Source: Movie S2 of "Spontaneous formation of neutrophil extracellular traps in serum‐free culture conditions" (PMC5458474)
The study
The authors purify neutrophils from the blood of healthy human volunteers, culture them with or without serum, and test whether serum affects the formation of neutrophil extracellular traps (NETs), which are nuclear DNA and enzymes released outside the cell that can trap bacteria.

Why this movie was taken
It is part of the time-course experiments. It shows live neutrophils in serum-free culture; a companion movie shows cells in 2% human serum. It is a single panel with a red and a green channel. The paper does not state the dyes used in the movie. Green is probably SYTOX Green, a DNA dye that cannot cross intact membranes and is used elsewhere in the study; the red label is not identified. The text links the movie to a culture of about 5 h, but the exact start, end and frame interval are not given. No clock or scale bar is visible in the first and last frames.

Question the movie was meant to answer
What happens over time to neutrophils kept without serum, in cell shape and in the two signals, and if anything changes, when and in which cells?

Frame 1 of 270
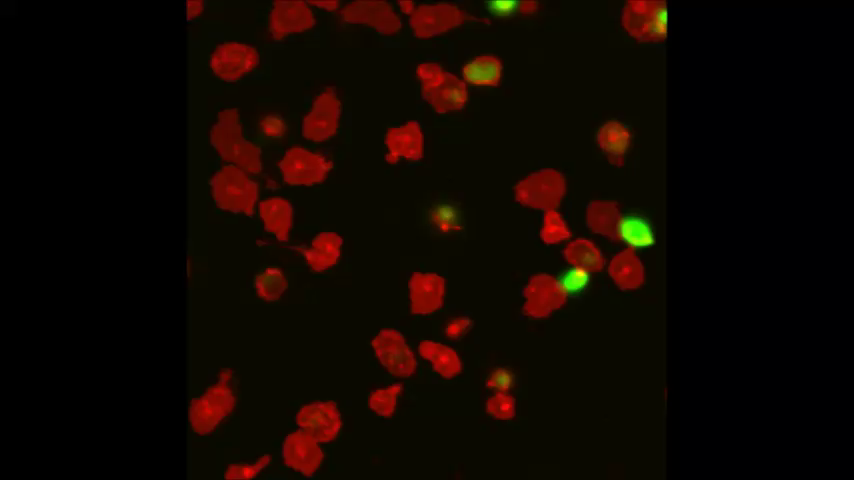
Neutrophils are short-lived blood phagocytes that crawl by pushing out an actin-rich front and pulling in a narrow rear, and that carry a lobed nucleus and granules loaded with elastase and myeloperoxidase. In NET formation as known from other work, chromatin decondenses, the nuclear envelope breaks down and the plasma membrane finally ruptures, releasing DNA with granule enzymes. The experiment asks whether neutrophils without serum proteins, which can buffer their contact with the substrate, take this route unprompted.

At the start, most cells are adherent and apparently intact: they exclude the probable SYTOX Green. The unidentified second label fills their outlines and often concentrates in one internal spot, perhaps a membrane dye gathered in an endosomal or Golgi-region compartment. Many cells are flattened with ruffled edges, and several are polarised with thin trailing tails, so they are probably already activated by adhesion and migrating.

A few cells, including two in the right-hand cluster, have strong, compact DNA-dye signal and little of the other label, indicating permeable membranes and condensed or still-confined DNA. Several smaller, rounder cells show a weak signal, possibly early leakiness or out-of-focus dying cells. No spread DNA clouds are visible, so these early deaths cannot be called NETs.

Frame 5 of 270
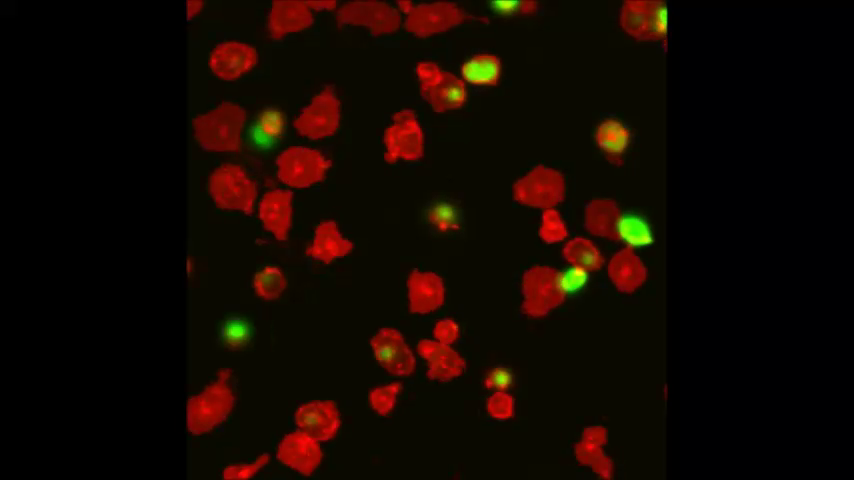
Two populations are diverging: intact neutrophils keep crawling, while already compromised cells take up more of the probable SYTOX Green. The tailed cell pulls in its rear within one frame, leaving a small fragment on the substrate, then repeatedly changes its protrusions with little net travel. Such tail release probably reflects myosin-driven contraction. Another polarised neutrophil crawls in from the lower edge, so motility persists without serum.

DNA-dye signal rises about two- to threefold in nearly all weakly labelled cells together, including the pair-member near the top and the small cell lower down, while intact neighbours stay dark. Such a shared rise fits dye still loading into already leaky cells as well as it fits worsening leaks. In a few still well-outlined neutrophils it brightens as a compact internal spot, probably nuclear DNA, although ingested debris is possible.

A blurred DNA-positive body appears against a small round cell at frame 2, then brightens and widens while that cell's own DNA signal climbs. It may be DNA starting to leave the cell, although an out-of-focus dying neighbour could look alike. Another body appears abruptly in formerly empty space and probably drifted in already dead. No spread DNA cloud has formed yet.

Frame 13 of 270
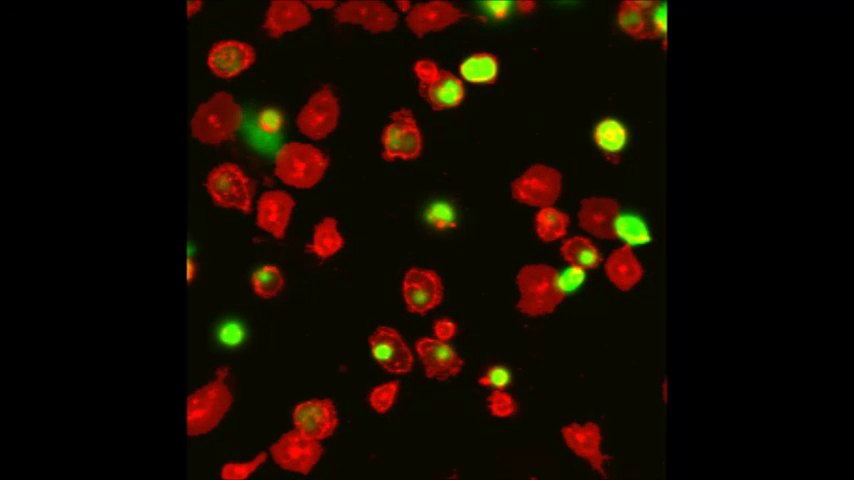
More neutrophils are losing their membrane barrier, and many do so while still spread. The neutrophil at mid-field is uniformly labelled at first; the unidentified label then redistributes to its rim and an internal arc, leaving a paler interior where a compact DNA-dye signal grows. Cells just below and above it follow a similar course, which suggests internal membranes reorganise before or as the dye enters, and makes nuclear DNA likelier than ingested debris.

In the rounded pair-member near the top, the compact signal abruptly enlarges to fill much of the cell. That fits chromatin decondensing or spilling from a failing nuclear envelope, a step known from NET formation, although necrotic swelling could look alike.

The blurred DNA-positive body beside the small round cell spreads into a faint haze reaching neighbouring cells. This is the first candidate for extracellular DNA release, though defocus may contribute. Many flattened neutrophils still exclude the dye, and the one near the lower edge keeps reshaping its protrusions, so death is asynchronous.

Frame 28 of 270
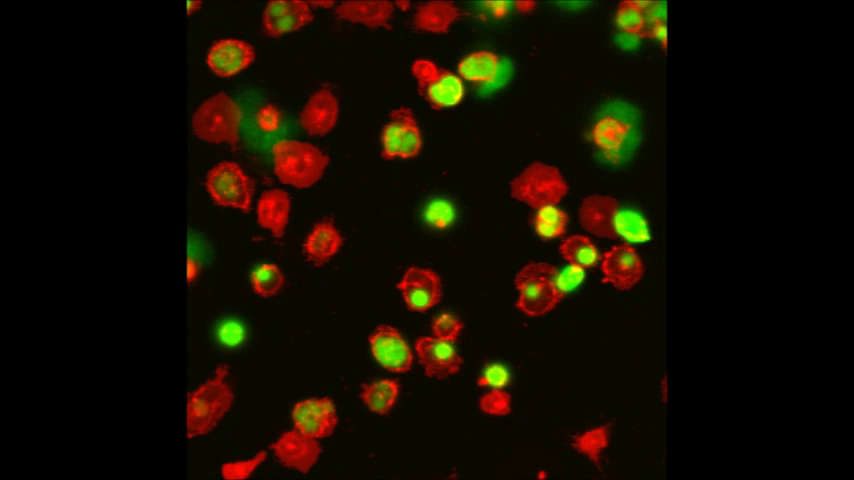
Neutrophils are now expelling DNA. The round, strongly dye-positive cell at far right holds its DNA confined, then suddenly spills it on one side; within a few frames the DNA surrounds the cell as a cloud while the body dims but keeps the second label. The bright oval cell near the top extrudes a DNA lobe more slowly. Simultaneous dimming and spread argue for transfer through a ruptured membrane rather than defocus, and fit NET release, though enzymes are not shown and lytic necrosis remains possible. The earlier haze also spreads further as its neighbouring round cell loses DNA signal, making that cell its likely source.

In the lower-middle cell, a stable compact spot abruptly swells to fill the body, probably decondensed chromatin still held by the plasma membrane.

New cells keep joining: the large flattened neutrophil in the right cluster first loses its uniform label, then gains a faint, brightening DNA spot. The neutrophil near the lower edge excludes dye and still changes shape.

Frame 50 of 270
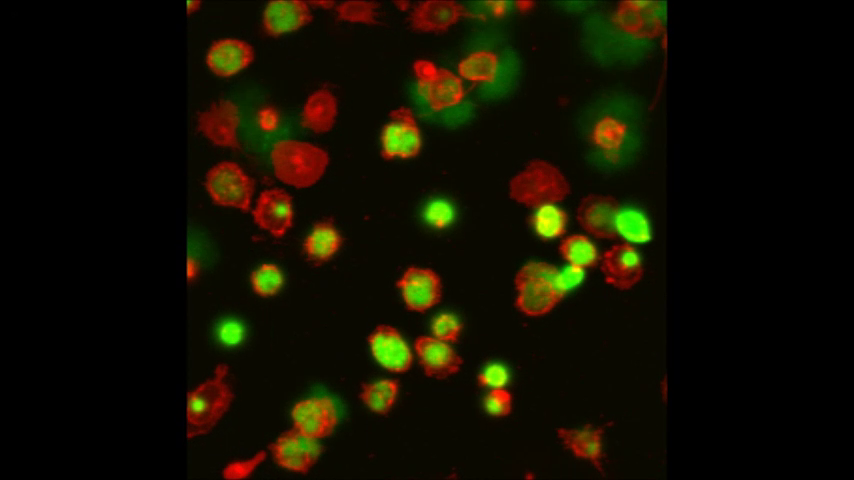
Neutrophil after neutrophil now runs through the same ordered collapse. The flattened cell of the right cluster, beside the bright DNA-positive body, first loses its central spot of second label, then gains a faint DNA spot that brightens to a compact ball. The ball then abruptly spreads through the cell and dims. Dimming with spread argues against mere extra dye entry; it fits chromatin bursting through the nuclear envelope and diluting in the cytoplasm. The larger flattened cell in that cluster and the mid-field neutrophil undergo the same swelling, so the dye must enter before the nucleus gives way.

The rounded pair-member near the top goes further: its DNA, already filling the body, escapes as a cloud and leaves a dim, still membrane-labelled remnant. Its oval neighbour's body dims similarly. Confinement thus ends at a second, separate rupture, probably of the plasma membrane.

The previously motile, star-shaped neutrophil near the lower edge has lost its uniform label and admits dye, so early motility gave no protection. The elongated lower-edge neutrophil and a few flattened ones still exclude it.

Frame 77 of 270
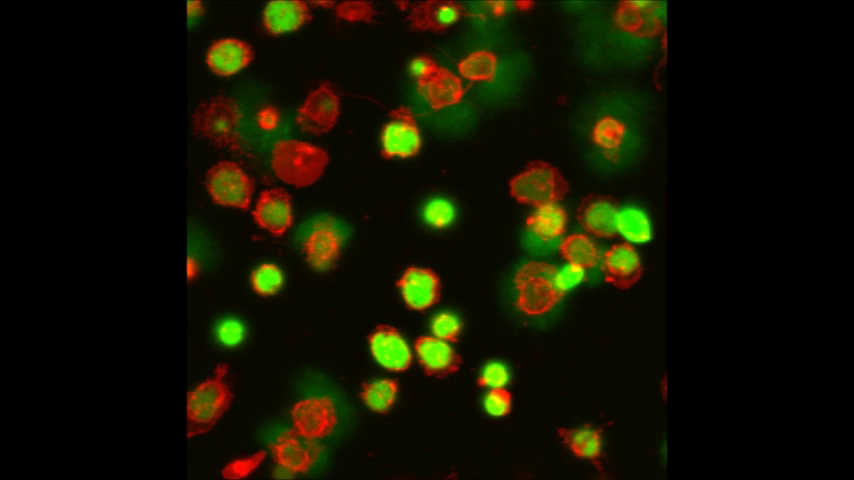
Neutrophils now pass both barriers in greater numbers, but each on its own timetable. The uppermost flattened neutrophil of the right cluster loses its uniform label, gains a faint DNA spot, and within about a dozen frames spreads that DNA through its body. A newly permeable neutrophil at the top edge keeps a compact spot for longer, so dye entry alone does not set when the nucleus gives way.

The second rupture is also variable. The bright round cell beneath that flattened neutrophil abruptly expels a cloud, as does the left-central cell slightly later, while the large two-lobed cell leaks gradually. All dim but keep their labelled outlines, suggesting local membrane breaches rather than cell disintegration. Several lower-middle neutrophils still hold expanded DNA inside.

Isolated, intensely dye-positive bodies neither swell nor release DNA, perhaps because they died earlier by apoptosis with condensed chromatin. Two upper-left neutrophils are just becoming permeable; the large flattened cell between them and the elongated lower-edge neutrophil still exclude dye.

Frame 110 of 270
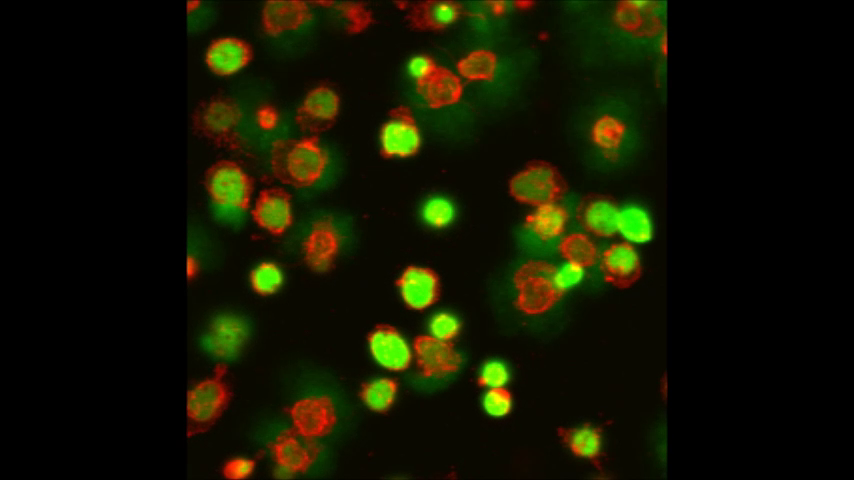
Most of the remaining flattened neutrophils are dying, and one now runs the whole NET-like sequence within this interval; a neighbour at the top edge still excludes dye and keeps reshaping. The large spread cell at upper left loses its uniform label, revealing internal rings, then admits dye. DNA soon fills its interior and, after a short pause, escapes as a one-sided cloud. Its two newly permeable neighbours also spread their DNA, but still retain most of it.

The elongated lower-edge neutrophil takes a different course: it retracts and rounds, then gains compact DNA signal while keeping strong second label. This could be apoptosis-like shrinkage, but its fate is open.

DNA also escapes from a top-edge neutrophil, which loses about half its signal in one frame, and from the lower-middle cell, which then keeps dimming. The upper-left edge cell differs: it extrudes a DNA lobe, yet its body grows brighter, so a breach need not empty the cell; more dye probably reaches chromatin that stays put. The isolated, dye-bright body at left bursts and fades within one frame, so compact bodies can still be poised to rupture. Others remain compact, and several cells hold expanded DNA. Older clouds thin, probably through dispersal; bleaching is unlikely to dominate, because confined DNA keeps brightening.

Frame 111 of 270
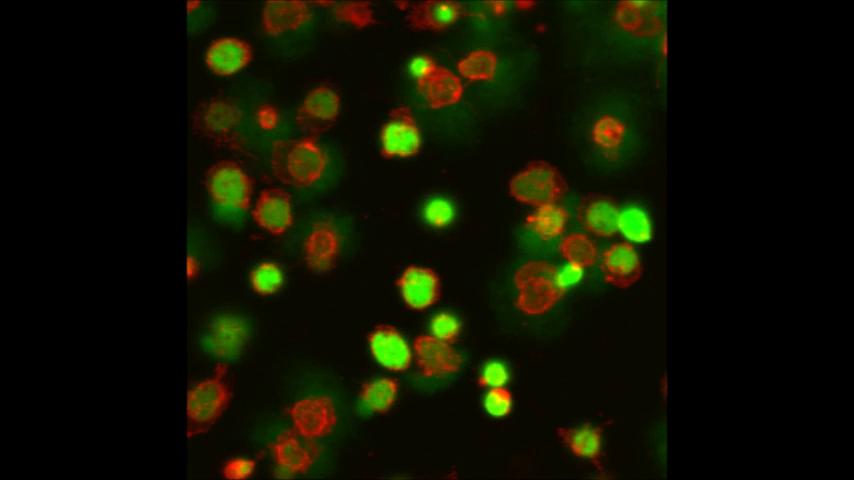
One more neutrophil crosses the final barrier: the small cell just below the large, bright oval cell in the lower-middle group ruptures within a single frame step. Its DNA had been expanded but confined. Now a lobe of DNA-dye signal protrudes from one side, and the second label still outlines the cell. The body loses little DNA signal beyond a field-wide dip in brightness at this frame, so most of its DNA is still inside and probably leaves through a local breach. In other work on NETs, swelling chromatin presses against a weakened cortex until the membrane gives way (PMC6138659), which could explain such a sudden, one-sided exit, but neither pressure nor cortex is visible here.

The brighter oval neighbour stays closed, so the moment of rupture depends at least partly on each cell's own state, and not simply on how strongly its DNA stains. The other neutrophils, including the upper-left group with its existing clouds, change little over this step.

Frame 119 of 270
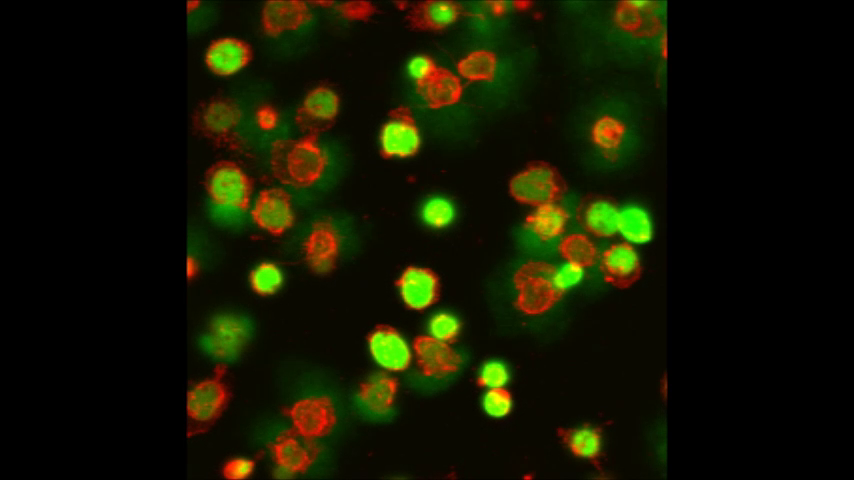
The ruptured neutrophil below the bright oval cell empties in two phases: a fast outburst, then slow spreading. One frame after the lobe appeared, its body has lost over a third of its DNA-dye brightness and DNA has widened into a cloud beneath and beside it; over the next seven frames the body dims only a little more while the cloud broadens. The second label still outlines a crumpled remnant of similar size. The breach therefore lets out one large share of DNA almost at once, but roughly half the signal stays behind. This probably reflects decondensed chromatin expanding through the opening, with later spread limited by its tangled, hydrated fibres, although neither is resolved here.

The large upper-left neutrophil, already breached, loses much of its remaining DNA signal as its ringed interior clears. The small ruffled cell near the foot of that group dims by about a third in one step, then recovers most of the signal as haze strengthens around it. That suggests an abrupt breach with most DNA still held, but overlapping clouds make the source of the haze uncertain.

The bright oval cell, the paired compact bodies and the rounded lower-edge neutrophil still confine their DNA, so a neighbour's release does not promptly trigger theirs.

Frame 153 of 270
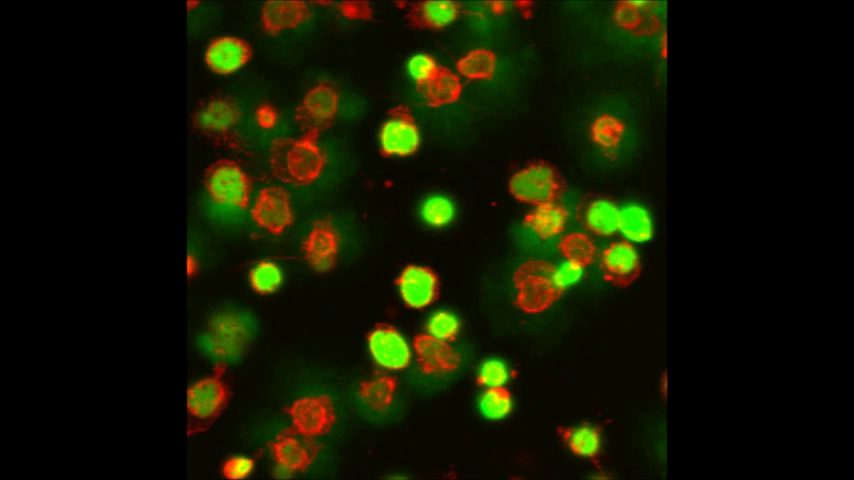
Few intact neutrophils remain to enter the death sequence, so this interval is mostly emptying or filling of cells that have already died. In the upper-left group, the uppermost neutrophil first brightens with its DNA held inside. Its body then loses about two-fifths of its DNA-dye signal within two frames, recovers part of it as a faint lobe appears outside its right flank, and fades again. The second label still traces its rim and internal ring, so the membrane probably breached abruptly at one spot while the DNA itself left slowly. The ruffled cell near the foot of the group, which had dipped and recovered in a similar way, now dims steadily, consistent with continued loss. Bleaching is an unlikely cause, since DNA confined in other cells brightens over the same frames.

That brightening is clear in the flattened neutrophil beside the bright body of the right cluster, whose faint, spread DNA has become nearly as intense as its neighbour. Dye probably keeps reaching chromatin that an unruptured membrane retains.

The lower of the paired compact bodies enlarges modestly, and DNA signal fills more of it as the second label recedes to one side, probably late chromatin swelling without release. The bright oval cell and the rounded lower-edge neutrophil remain closed. Lower-middle clouds thin further.

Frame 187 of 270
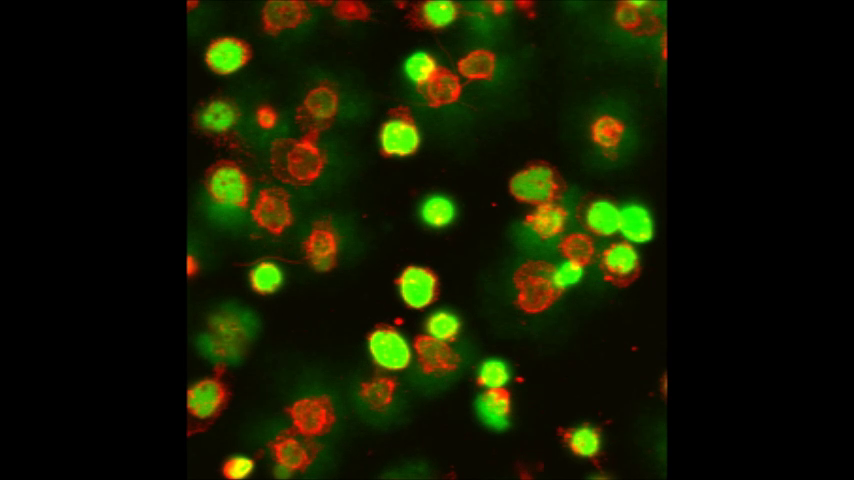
The lower of the paired compact bodies now opens and lets its DNA out slowly, rather than in an outburst. Its smooth DNA-positive body first bulges on the side away from its partner; the DNA then fans out there with a blurred edge while the body dims. The second label stays gathered as a cap near the partner, so the breach is probably local and opposite that cap. The earlier reading of swelling without release therefore caught a stage before rupture, and compact DNA staining does not by itself mark a cell that will stay closed. This fits delayed NET-like release, but secondary lysis of an apoptotic cell could look similar. Its touching partner, the bright oval cell and the rounded lower-edge neutrophil still confine their DNA.

The small dye-bright cell in the upper pair enlarges slightly, possibly early chromatin swelling. A faint DNA haze widens at the bottom edge, probably from a cell outside the field. The emptied remnants keep their labelled outlines.

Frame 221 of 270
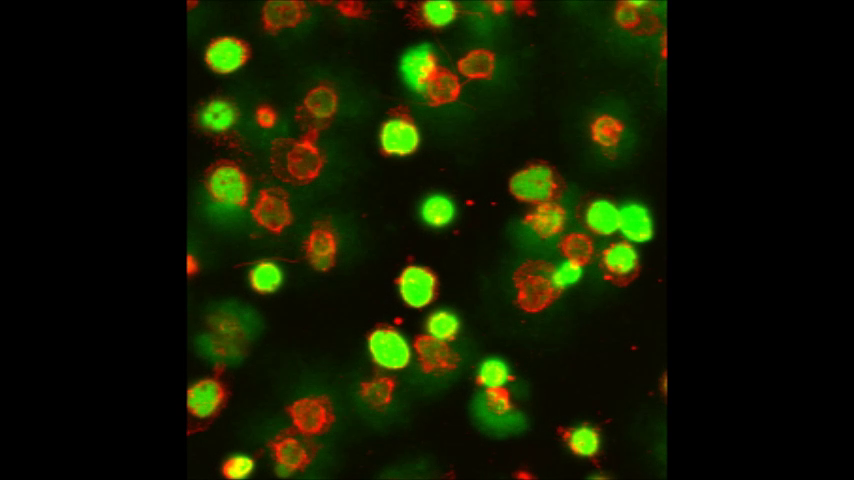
A second small, compact cell now releases its DNA slowly, repeating what the lower paired body did. The dye-bright cell of the upper pair first swells on the side away from its neighbour, and the DNA then fans out there as a soft-edged lobe, so its earlier enlargement was indeed a prelude to release. The second label gathers in an irregular band beside the neighbour, opposite the lobe. In both cells, DNA may exit where little membrane or cytoplasm covers it, or simply toward free space away from the contact. Late NET release and secondary lysis remain hard to separate here.

The lower paired body keeps emptying: its DNA widens into a dimming crescent, leaving a small remnant rich in second label. A faint haze appears beside its upper partner, but that partner stays bright, so the source is uncertain.

The bright oval cell and the rounded lower-edge neutrophil still hold their DNA, showing that permeable neutrophils can stay unruptured for long periods.

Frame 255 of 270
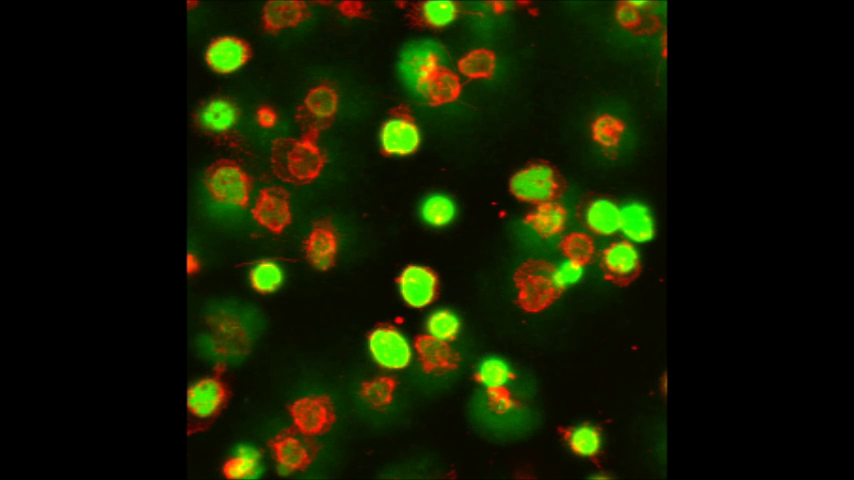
The rounded lower-edge neutrophil that kept strong second label now loses confinement, so its long-open fate is late DNA release. Its compact DNA signal first widens slowly away from the label-rich side, then extends beyond the body as soft-edged lobes while the second label stays gathered opposite. This cell shrank before becoming permeable, so secondary lysis of an apoptotic cell is at least as plausible as delayed NET formation. As in the two earlier slow releases, DNA leaves opposite the label-rich cap. Here it spreads toward the nearest neighbour, which favours a weak spot in the cell's own cover over expansion simply into free space.

The upper-left edge neutrophil, which breached long ago but kept bright DNA inside, abruptly loses about a quarter of that signal within three frames near frame 250. No new lobe appears beside it, so a second breach is only a guess; its persistent interior shows that a ruptured cell can keep much of its DNA. The other emptied upper-left remnants barely change.

The upper-pair cell empties further, its DNA broadening and dimming to uncover an irregular labelled remnant. The lower paired cell's crescent also widens and fades, consistent with dispersal. The bright oval cell and the lower pair's upper partner remain closed: death is widespread, but release remains incomplete.

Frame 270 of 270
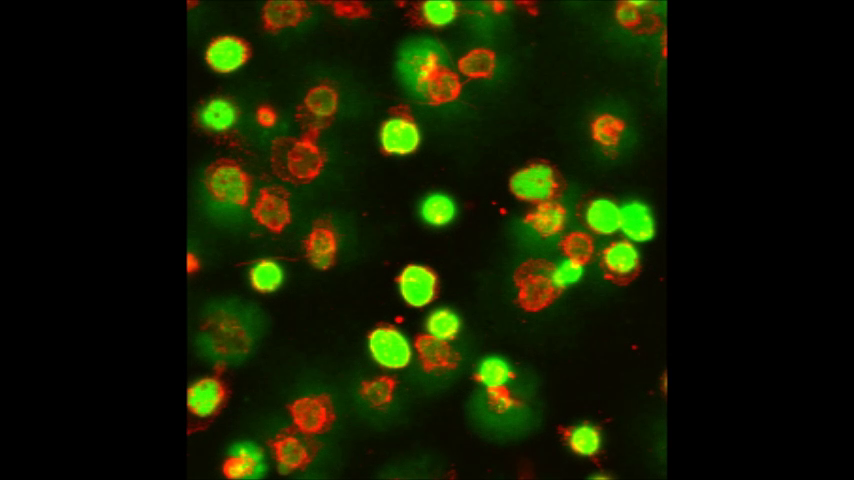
The system is close to its end state, with only slow release still under way. The rounded lower-edge neutrophil keeps emptying: its DNA lobes broaden farther beyond the body, opposite the label-rich cap. This continued spread confirms lost confinement but does not separate delayed NET formation from secondary lysis. The upper-pair cell's cloud widens very slightly, while older remnants keep their outlines and nearby haze.

The bright oval cell, the lower pair's upper partner and several other permeable cells still hold their DNA, so dye entry does not commit a cell to prompt rupture. At the top edge, a label-positive, DNA-dye-negative neutrophil still changes shape repeatedly. It has been there since the first frame, has drawn in from a flattened form to a smaller, spiky one, and never gains a DNA spot in the part within view, so at least one cell survives among dying neighbours.

Across the movie, most initially dye-excluding neutrophils lost uniform label, admitted dye, expanded their DNA and often released it, asynchronously. This fits NET-like death, but without enzyme labelling this movie alone proves neither NET identity nor that serum withdrawal caused it.

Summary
Most neutrophils kept without serum stop crawling and lose their barriers in sequence, each on its own schedule. At frame 1 most are adherent and exclude the probable SYTOX Green; several are polarised, though a few are already dye-positive. By frame 13 many lose their uniform second label, which resolves into rims and internal rings, and admit dye as a compact, probably nuclear, spot. DNA then expands through the body, consistent with chromatin decondensing and the nuclear envelope failing. A first possible release begins beside a small round cell at frames 2-5 and is a haze by frame 13; clear one-sided spills follow from frames 20-23, leaving dim, outlined remnants. Swelling and release continue through frames 50-110, when nearly all remaining flattened cells become permeable. Release can be abrupt, as at frames 63-64, 94-95 and 110-112, or slow, as in three late cells (frames 153-270). At frame 270 several permeable cells still confine their DNA, which brightened over time, and one top-edge neutrophil still excludes dye and moves. The frame interval is unknown, so frames cannot be converted to hours, although the text links the movie to a roughly 5 h culture.

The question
The movie answers the descriptive question clearly for most cells in the field. Motile or spread neutrophils become stationary, their second label shifts from uniform to rims and rings, and DNA-dye signal appears, expands and often escapes. Permeability and swelling spread mainly between frames 13 and 110; release is clear from about frame 20 and continues to frame 270. Frames 1, 28, 111, 187 and 270 show the course.

The 2% serum companion differs strongly. Its neutrophils stay mostly small and round, some crawling; none is dye-positive at frame 1 and about 9 of roughly 45 are by frame 270. Their DNA swells into smooth balls without the broad extracellular haze that comes to cover much of the serum-free field. The pair therefore links missing serum to flattening, death and DNA escape, and makes illumination alone an unlikely cause if both were imaged alike. Other work likewise found that serum albumin lowers spontaneous NET formation (PMC6354573). Still, this is one field per condition, and the serum-free cells were already flatter and partly dye-positive at frame 1. NET identity remains only partly supported, because enzymes are unlabelled and lytic death can look similar.

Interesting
1. Dye enters before DNA expands in many cells (frames 13-50). The plasma membrane may become permeable to small molecules well before it lets chromatin out, or dye binding may itself loosen chromatin. The order is fairly certain, the cause is not. Test: image dextrans of graded size with a nuclear-envelope marker, and vary or delay the DNA dye.

2. Permeable cells can hold expanded DNA for very long; the bright oval cell does so from frame 28 to 270. In other work small neutrophils rupture sooner after filling with chromatin (PMC6138659), yet small cells here also stay closed, so size alone is not enough. Remaining cortex or incomplete chromatin loosening may restrain them. Confidence is high for retention, low for mechanism. Test: label actin and histones, then weaken the cortex or add DNase or protease.

3. Three late cells release DNA opposite a cap of second label (frames 153-270). The cap may mark where cytoplasm and membrane gather, leaving a weak side. Confidence is moderate, with only three cells. Test: three-dimensional imaging with membrane, elastase, citrullinated-histone and caspase markers, which would also separate NET release from secondary lysis.

